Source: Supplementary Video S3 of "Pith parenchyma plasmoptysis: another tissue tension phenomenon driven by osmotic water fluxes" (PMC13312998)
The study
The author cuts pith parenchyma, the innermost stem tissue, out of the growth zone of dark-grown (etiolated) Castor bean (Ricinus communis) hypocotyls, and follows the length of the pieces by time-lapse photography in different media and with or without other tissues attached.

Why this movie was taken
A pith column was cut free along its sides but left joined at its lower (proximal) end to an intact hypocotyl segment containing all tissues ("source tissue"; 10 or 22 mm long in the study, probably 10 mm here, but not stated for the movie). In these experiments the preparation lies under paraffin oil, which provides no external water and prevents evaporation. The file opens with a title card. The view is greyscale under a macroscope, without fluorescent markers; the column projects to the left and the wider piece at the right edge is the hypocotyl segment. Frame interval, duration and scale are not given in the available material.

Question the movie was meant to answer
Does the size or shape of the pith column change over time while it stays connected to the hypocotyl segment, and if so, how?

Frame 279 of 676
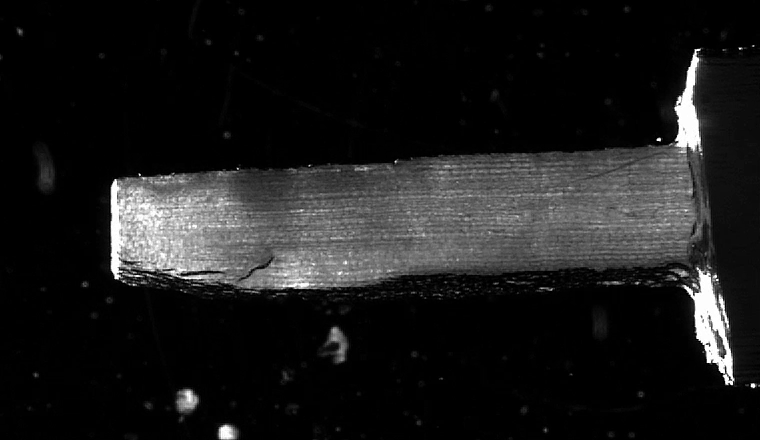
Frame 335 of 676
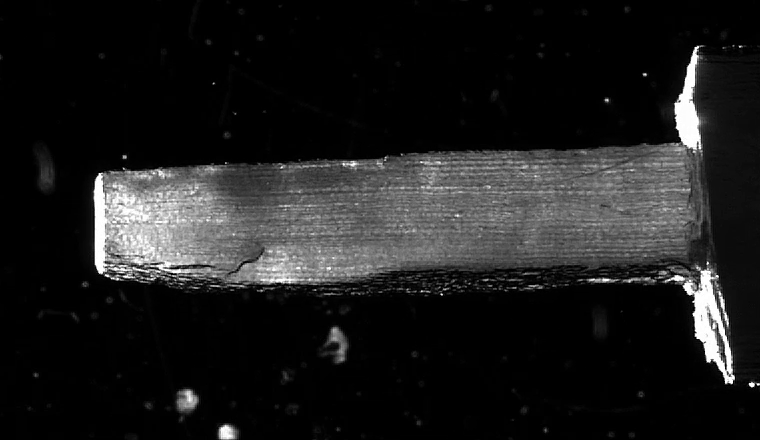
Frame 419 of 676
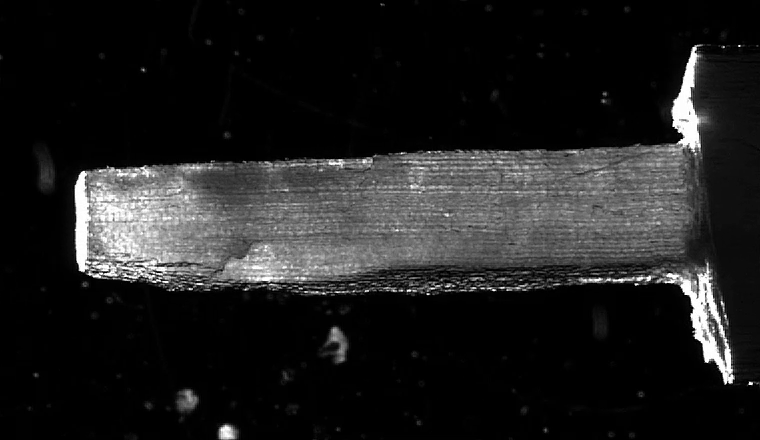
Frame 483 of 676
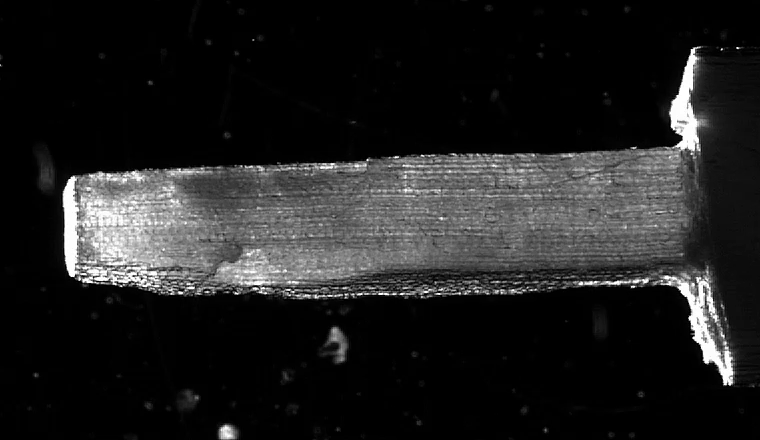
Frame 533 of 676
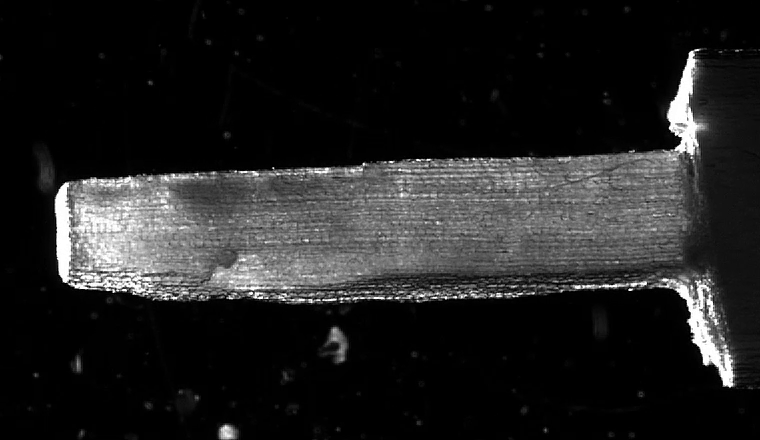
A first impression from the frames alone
Pith lengthens for hours under oil without visible thinning while joined to its source. Frames: the column gains roughly 10% from the rim, about 7% between surface marks, with ever slower elongation that has not stopped at the end. Local widths show no consistent decrease, although constant volume would predict 3-5% thinning. Knowledge: oil supplies no water. Inference: the pith probably draws water from the attached living segment and expands mainly along its axis, so tissue tension could be regenerated by water redistributed inside the stem. Width scatter and unseen depth keep this short of proof.

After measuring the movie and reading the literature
Attached stem pith lengthens under oil, hardly thinning
In one filmed specimen, a strip of inner stem tissue kept under oil but joined to intact stem first shrank slightly and then lengthened for about seven hours with too little visible narrowing to account for it; the paper already reports the lengthening and attributes it to water moving in from the attached stem.

What is missing comes first: neither depth, weight nor the size of the source can be measured in this film, so neither volume gain nor water movement is shown by it. It is one column in one movie.

The observation itself holds. The column lies under paraffin oil, joined at its base to an intact hypocotyl piece. The running part covers 420 minutes. The column first shortens by 1.7% in 14 minutes, then lengthens to 10.6% above its start. The rate drops from 3.9 to 1.0% per hour without reaching zero. Debris stays still, so this is not drift. Surface marks separate by only 6.3%, although all five regions end longer. The difference comes from a zone about 0.4 mm long at the rim; whether that zone stretches or pith bulges from inside the source cannot be told.

The column hardly narrows. The outline is narrower at none of ten usable positions. Texture tracking within the upper face, free of edge thresholds, gives 0.5-0.9% thinning, within its error, where constant volume would need about 3-5%. The same method recovered an artificial 4% narrowing. Against this, nine of eleven positions lean slightly negative, and the face near the base lost up to 4 pixels around frame 583 while the flank widened, so a small roll or 1% thinning is possible. 'Without visible thinning' should read 'with too little visible thinning'.

The likely cause is water drawn from the attached segment, as the author proposes. The support comes from the paper's controls, not this film: with eight columns per treatment, attached columns lengthen two to three times as fast as source-free ones. In Movie S2 a source-free segment under oil shrinks and then stays flat. Against a simple supply story, source-free columns also lengthen slowly for hours, and 10 and 22 mm sources do not differ significantly. A killed source is lacking, so a chemical influence remains possible. Regenerated tissue tension is untested.

The paper reports the lengthening and its explanation in text and Fig. 4 and credits the idea to Sachs. All four figures were viewed; none gives width or volume for these columns. What is left as new is a limit on thinning in one specimen, and uneven stretch: 10.4% at the base, 3.4% beside a crack. The base recovers first, but the region behind the tip recovers last, so a wave of water from the source is not established. The finding is mainly already in the source paper and is scored low.

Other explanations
1. Constant-volume reshaping, about 8%: against it, surface thinning is about 0.5-0.9% where about 3-5% is needed, by a method that recovers an imposed 4%. For it, depth is unseen and could hold all the loss (about 6-9% at the base).
2. Growth from water already in the column, about 5% as main cause: source-free columns lengthen slowly, but significantly more slowly.
3. Hormones, sugars or ions from the attached segment rather than water supply, about 5% as main cause and possible as a contributor: no killed source or chemical control, so not excluded (inference).
4. Elastic release after cutting, under 1%: the tissue first shrinks and then extends for 7 h; the author calculates 3.6 s for elastic release.
5. Drift or zoom, under 1%: debris is still. A small roll or tilt is not excluded and limits the width result.

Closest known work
PMC13312998 (source paper, opened): same movie, same elongation, source-free control and explanation. Left as new: a surface-thinning limit of about 1% and uneven stretch, in one specimen. It credits Sachs 1874 with water redistribution and cites Matyssek, Tang and Boyer 1991 and Peters and Tomos 2000; I know these only through its text. PMC59028 (Peters and Tomos 2000): tried, not in the open collection. PMC6093493 (opened, passages): tissue stress and wall strain in epidermal strips; no pith-under-oil experiment in the passages seen. PMC12712432 (abstract only): hydraulics of meristems.

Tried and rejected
Fixed-threshold widths jumped 15-20 px as the flank brightened. A row fit giving 5.6% basal thinning included the flank and was replaced by face-only tracking with an imposed-thinning control. A base-to-tip wave was not supported by half-rise times. S2 width after water is not usable as a thinning control: it is measured through the droplet, which can distort the outline. Nine literature searches in all found no closer open paper.

